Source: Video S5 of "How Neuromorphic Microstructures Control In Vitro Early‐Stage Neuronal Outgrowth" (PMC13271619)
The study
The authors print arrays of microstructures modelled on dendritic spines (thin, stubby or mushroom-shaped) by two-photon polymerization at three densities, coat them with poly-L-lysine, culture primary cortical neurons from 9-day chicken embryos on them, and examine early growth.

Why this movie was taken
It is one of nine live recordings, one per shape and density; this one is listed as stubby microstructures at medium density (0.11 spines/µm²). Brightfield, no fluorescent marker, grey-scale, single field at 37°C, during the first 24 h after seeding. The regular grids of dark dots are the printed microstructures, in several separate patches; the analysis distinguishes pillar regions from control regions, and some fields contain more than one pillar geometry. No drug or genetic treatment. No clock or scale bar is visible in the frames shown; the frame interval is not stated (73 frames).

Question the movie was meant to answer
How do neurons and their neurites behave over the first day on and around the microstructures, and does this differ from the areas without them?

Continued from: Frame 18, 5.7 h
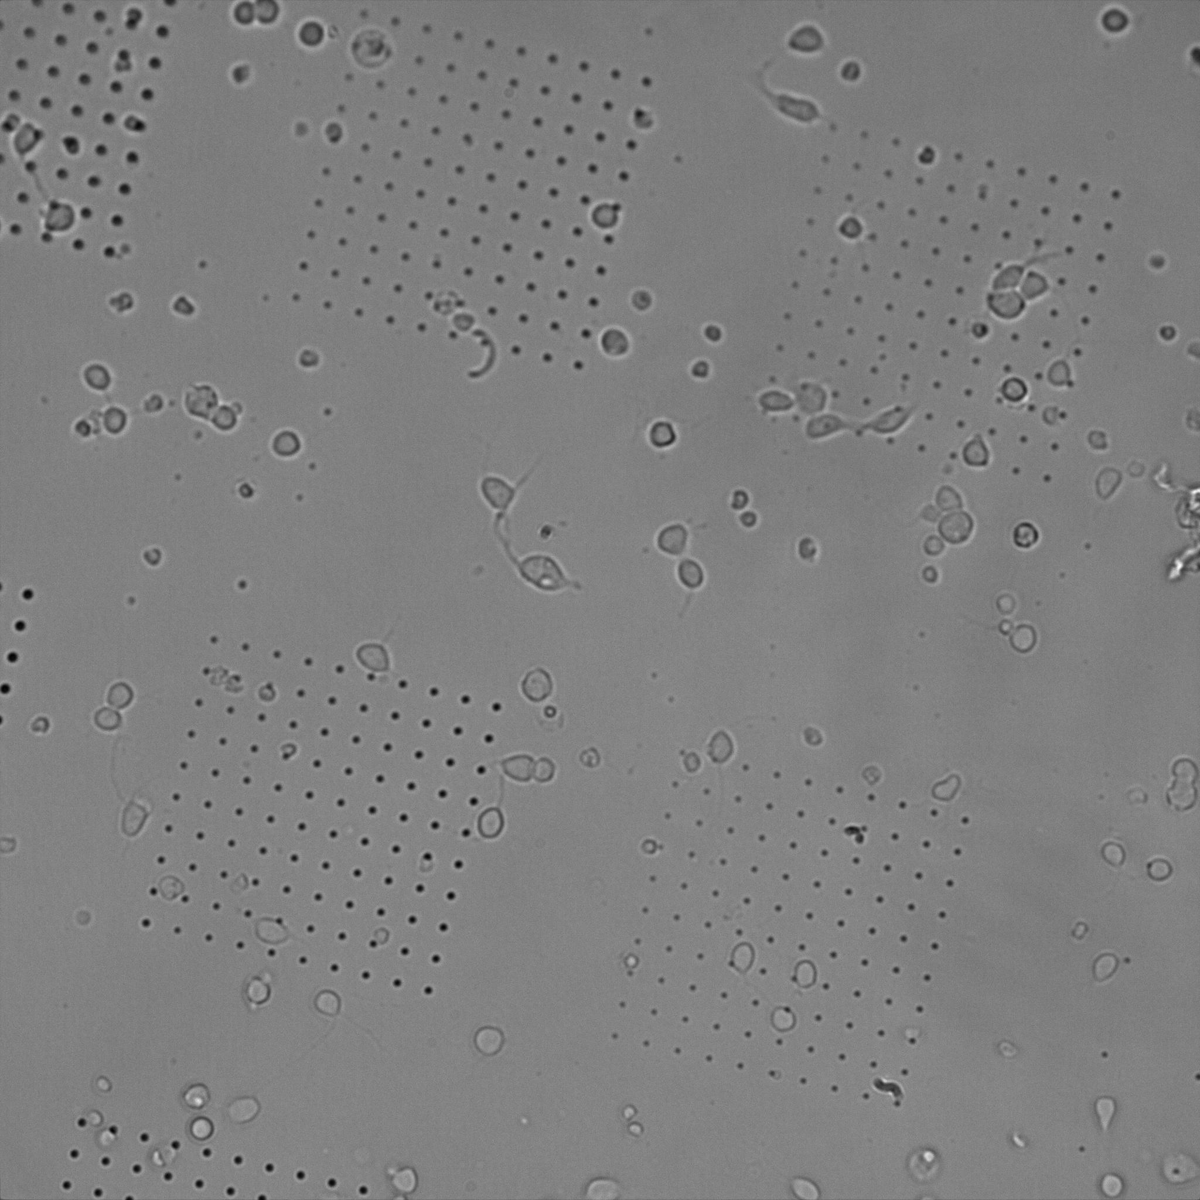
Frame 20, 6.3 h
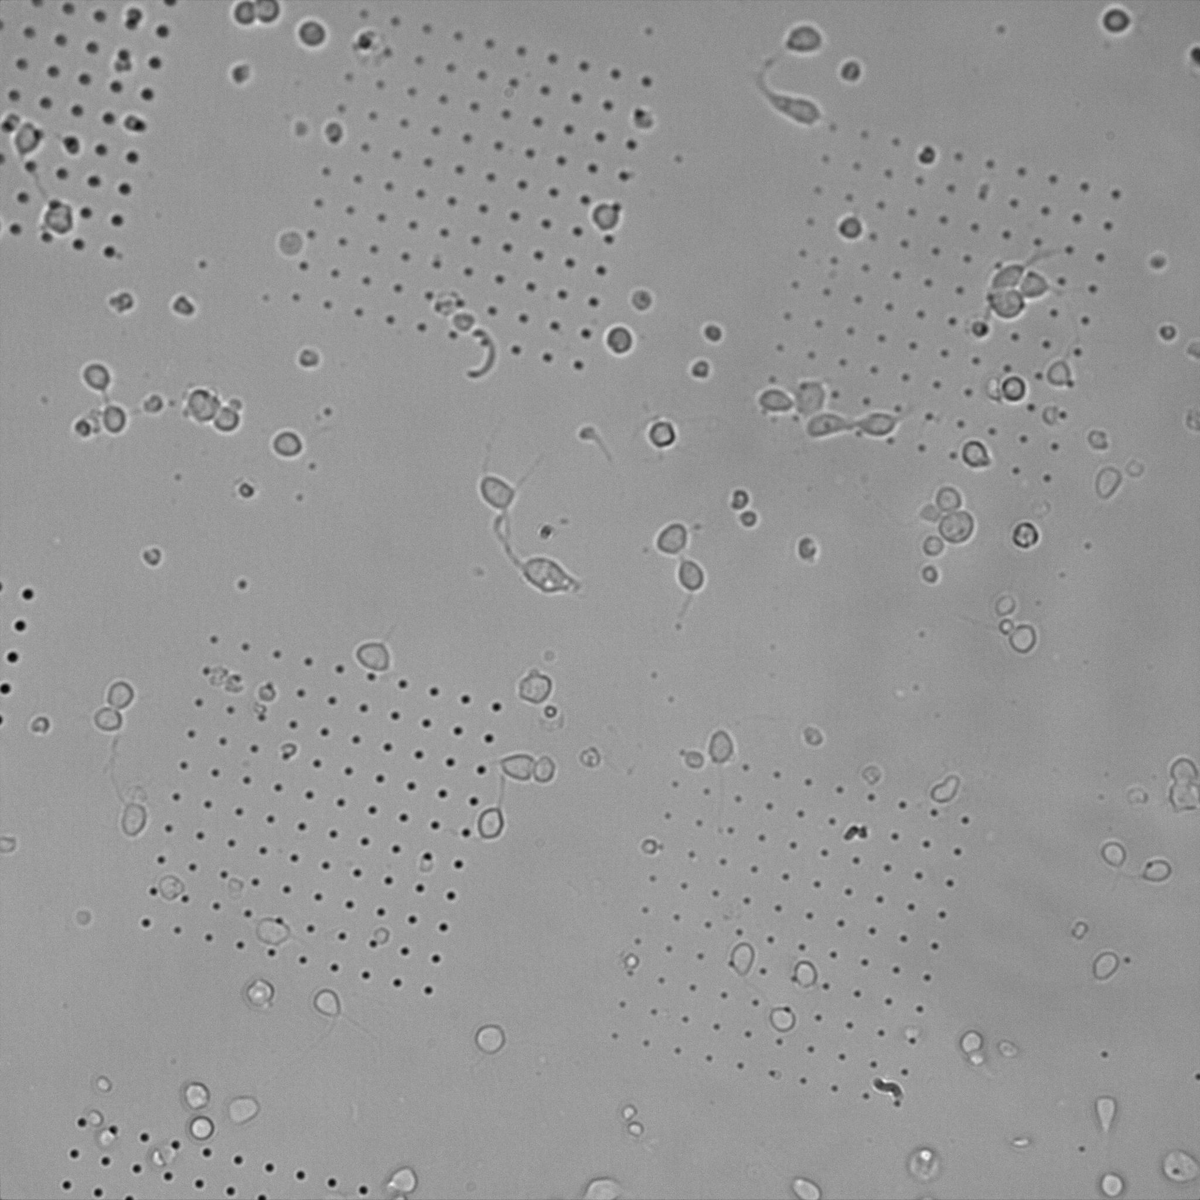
Neurons are closing on their linked neighbours, while newly formed points and tips elsewhere are still withdrawing. The clearest movement is on pillars: at the upper right array's lower edge, the stretched soma shortens and slides along its link, past the pillar it had overlapped, leaving a thin trailing process behind. The pair is now about a quarter closer than early in the recording. Pulling along the link, probably by actomyosin or microtubule motors, fits this, and the pillar did not hold the soma.

On flat substrate right of the lower right array, a round neuron becomes oval as a faint thread to its neighbour firms up. Far left, the thin link between two somata, visible on and off since about 1 h, thickens. These contacts need not be synapses. The spindle-shaped cell's trailing tail curves closer to the oval cell above it, though contact is uncertain.

The teardrop cell at the upper right array's lower edge loses its inward point, weakening the suggestion of pillar guidance. In the bridged flat-area pair the lower soma keeps its bright vacuole, and its bridge persists.

A granular cell beside the upper middle array collapses by 6.0 h, probably by lysis. New bodies still settle, including one that already carries a tail, perhaps retained through dissociation.

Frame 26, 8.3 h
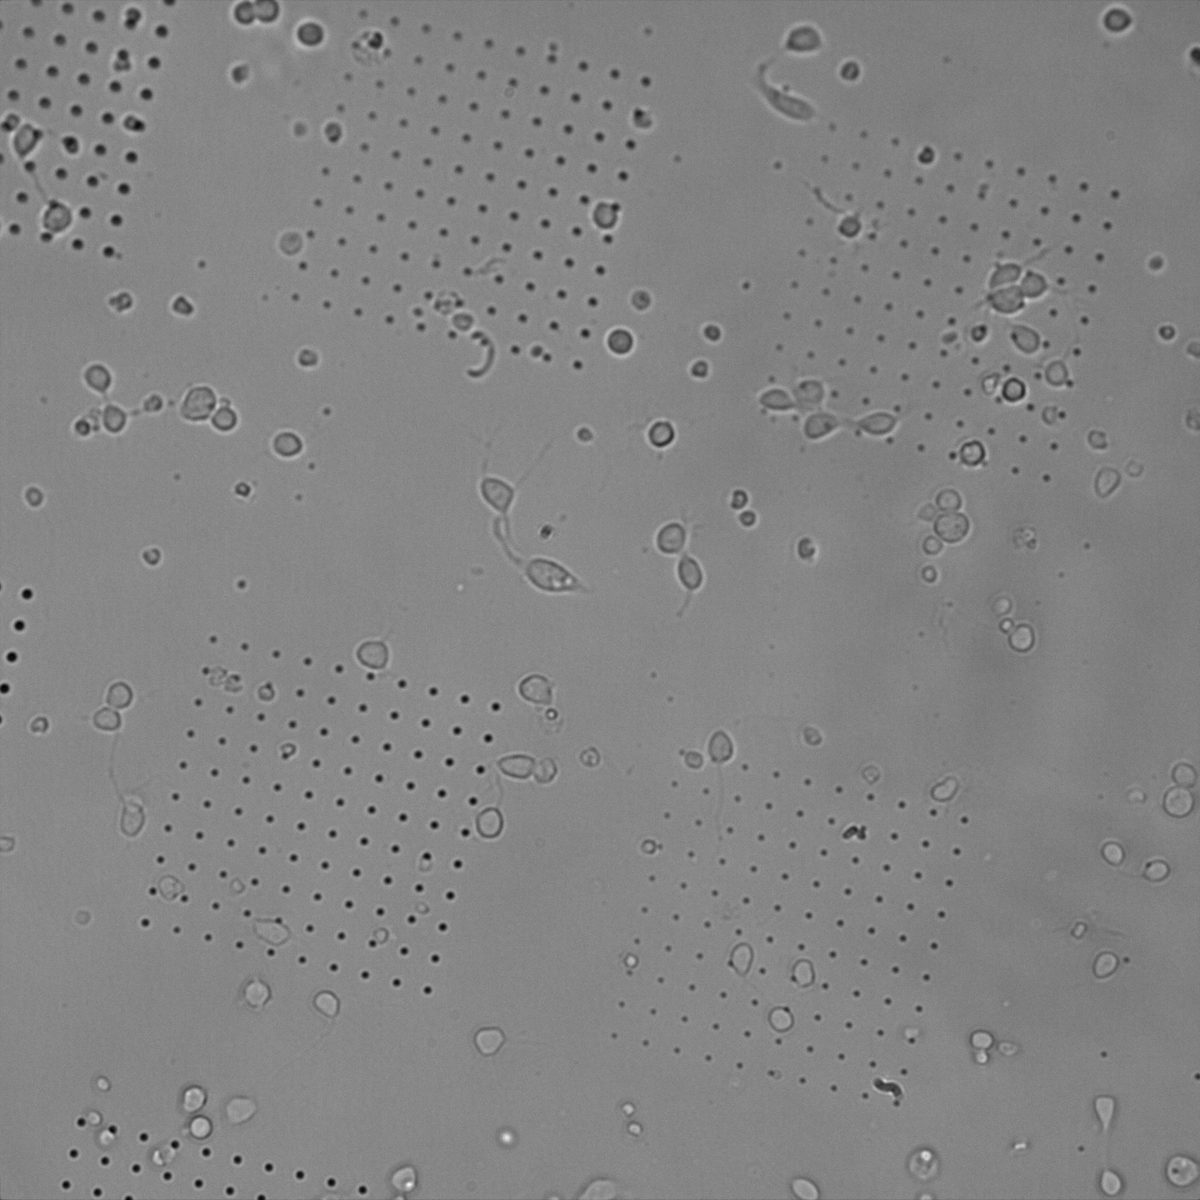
Neurons are consolidating a few links while culling weaker processes, and some damaged cells are still dying. On flat substrate at the lower right, the teardrop cell's neurite now reaches the cell it pointed at, while the bridged pair persists and its lower neuron tapers into a longer free tip. The compact cell's hair-fine sprouts are no longer visible, and the neuron below the lower left array keeps only one of its two processes. Adhesion to a neighbour may favour survival of a neurite, though dimmer light could hide fine threads.

The lobed cell at far left smooths and points toward its neighbour, which favours active protrusion over injury. Below the upper right array, a granular cell abruptly collapses between 7.7 and 8.0 h, probably by lysis.

Inside that array, an oval cell settles beside the trio by 7.0 h and stays. A wavy tail on another soma appears only at 8.3 h, so it may be a captured fragment rather than outgrowth. Pillar guidance remains unproven.

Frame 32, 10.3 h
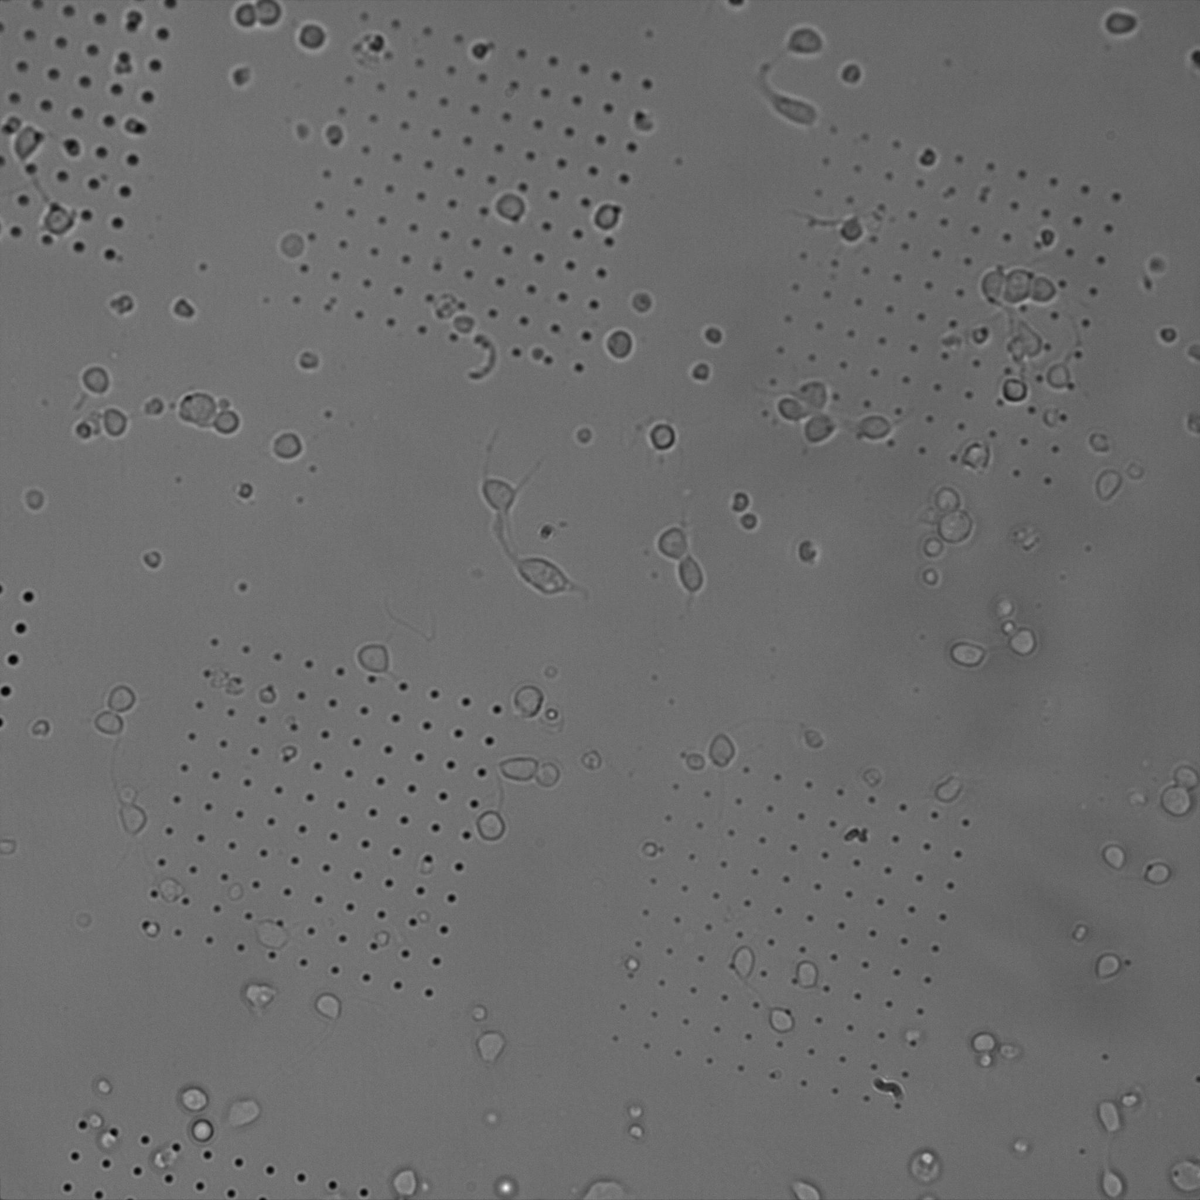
Neurons are extending selected neurites while others retract, and whole somata are shifting into tighter groups. Inside the lower right array, the fine process that has joined an oval neuron to the soma below since about 5 h is now straighter and clearer, and that lower soma has become angular along its line, suggesting adhesion and perhaps tension. Together with the linked pairs in the upper left and upper right arrays, this shows that pillars do not prevent contact, though guidance remains unproven.

In the upper right array the trio rearranges from a triangle into a row, while the oval cell below stretches and points toward it. At that array's lower edge a cell rounds and draws closer to its partners, probably through cell-cell adhesion and actomyosin contraction.

On flat substrate the main bridge persists, and the far-left link is still visible at 10.0 h; it is lost from view only in the dim last frame. The neuron left of the lower left array regains a process opposite its established one, and by 9.7 h a small round body separates from its soma along the neurite to the pair. A pointed cell inside that array rounds up. Threads that appear abruptly elsewhere may be drifting fragments. New cells settle by 9.3 h on flat substrate, where one shows a thin link to its neighbour by 10.0 h, and by 9.7 h among pillars.

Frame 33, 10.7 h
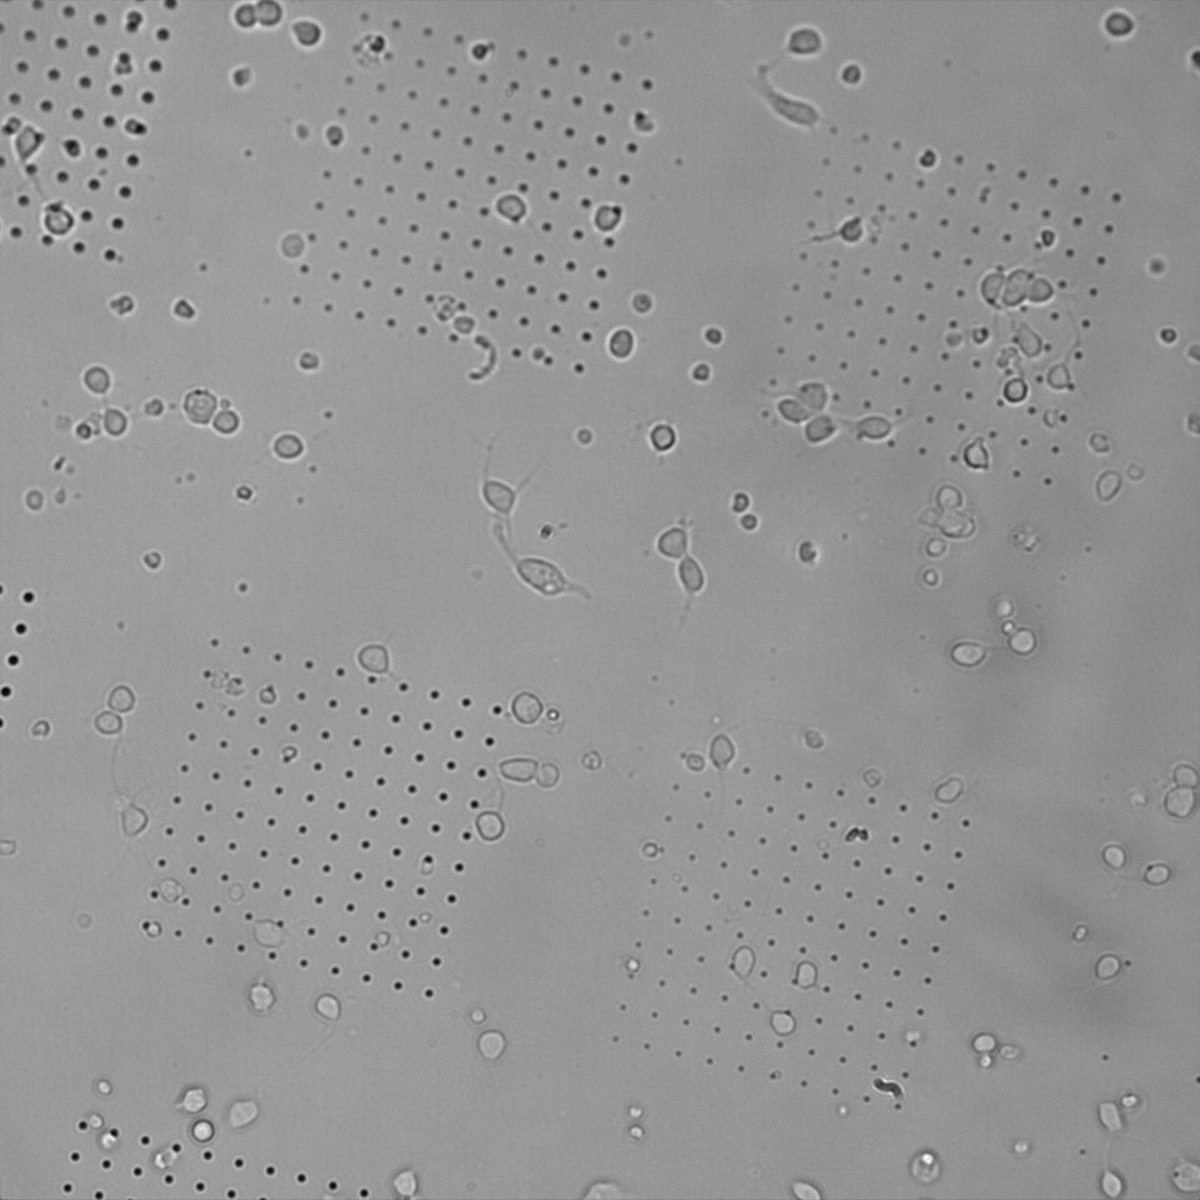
Neurons are still sprouting and withdrawing processes within a single interval, with little net network growth. On flat substrate left of the bridged pair, a round cell becomes oval and shows hair-fine processes at opposite sides, probably actin-based protrusions not yet stabilised by microtubules. Farther left, the short link between two somata is clear again, and the thread that briefly trailed the upper one is gone; it had drifted in from the medium, so it was probably a fragment rather than a retracted tail. The lower member of the flat-area pair lengthens its free process.

Inside the lower right array, the angular soma rounds slightly and its link becomes fainter, consistent with lost tension or weakened adhesion. In the upper right array, the curved process between a lower-edge soma and the trio becomes clearer, but its curve does not establish pillar guidance.

The bent thread above the lower left array vanishes abruptly, favouring a drifting fragment. The wavy tail in the upper right array shortens and straightens, leaving its origin uncertain. Small bodies arriving on flat substrate may be debris.

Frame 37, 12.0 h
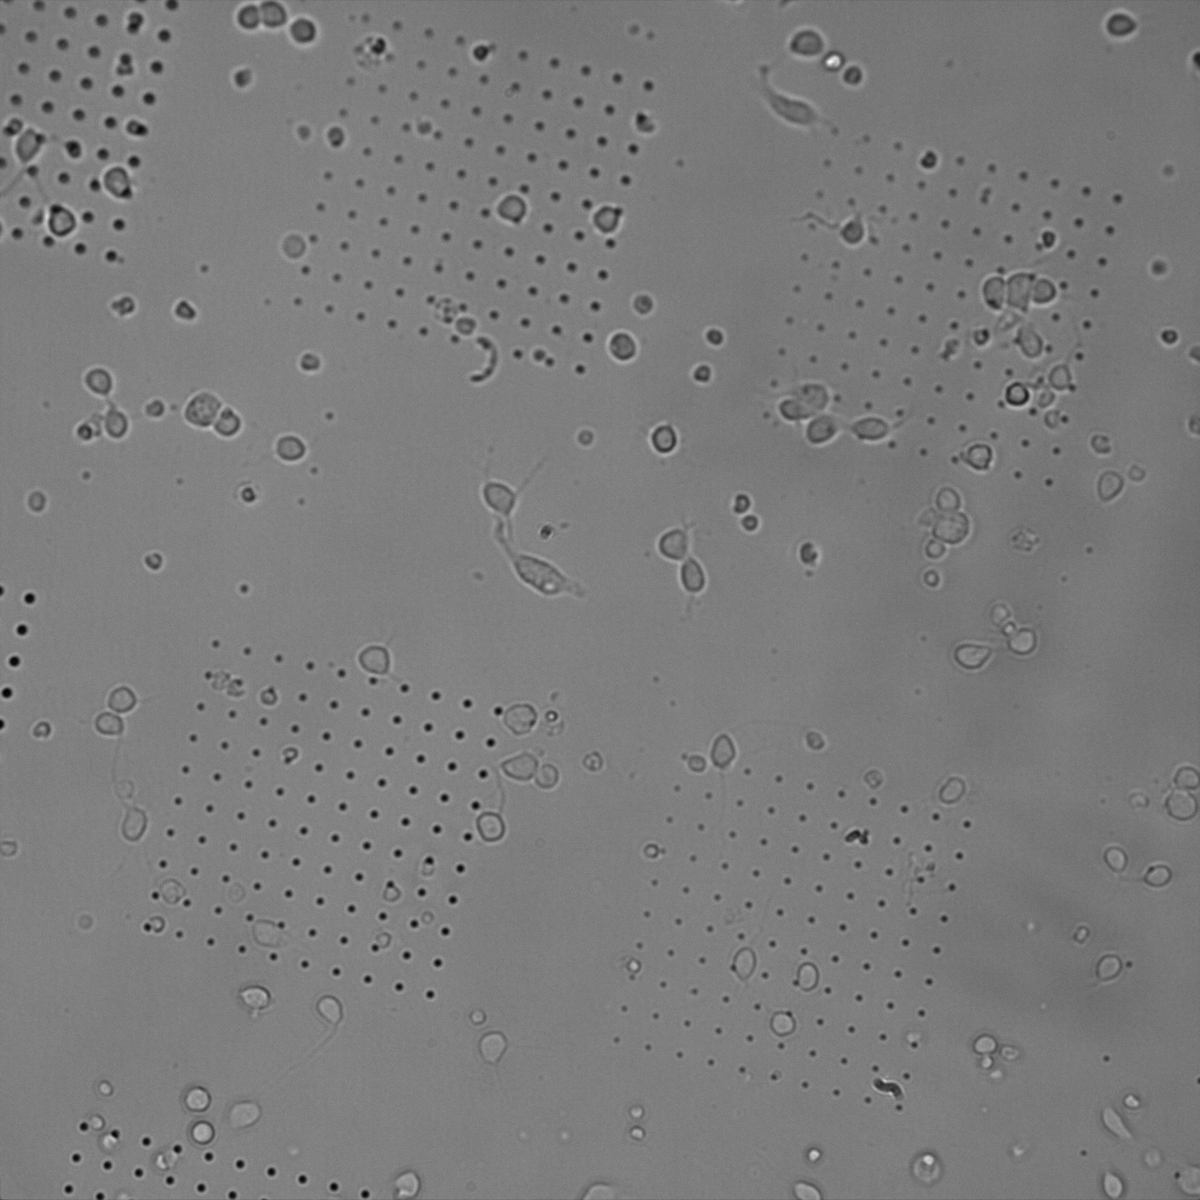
Neurons are breaking symmetry and strengthening short-range contacts, while existing links and free tips remain reversible. On flat substrate between the lower arrays, a nearly round neuron becomes teardrop-shaped and sends out hair-fine processes. Below the lower left array, the established neurite thickens near its soma from about 11.3 h, consistent with microtubule entry. Left of that array, the small body moves off the soma along the neurite toward the pair. Below the upper right array, the recently settled cell becomes teardrop-shaped, its point on the thin link to its neighbour. Adhesion plus tension along a process could produce these pointed shapes.

Conversely, at the lower right, the upper cell of a linked pair becomes spindle-shaped, its link disappears and its point swings toward a large granular neighbour, so contact did not guarantee survival. The central bridge persists, but its lower neuron's free tip and the adjacent pair's long process shorten.

Pillar areas show the same mix. Inside the upper left array, the upper neuron of the linked pair gains a second, sturdy process running away between pillars. Inside the lower right array, the oval neuron sends a faint process away from its partner, and a new cell settles among the upper left pillars by 11.7 h. Growth on both surfaces still gives no clear pillar effect.

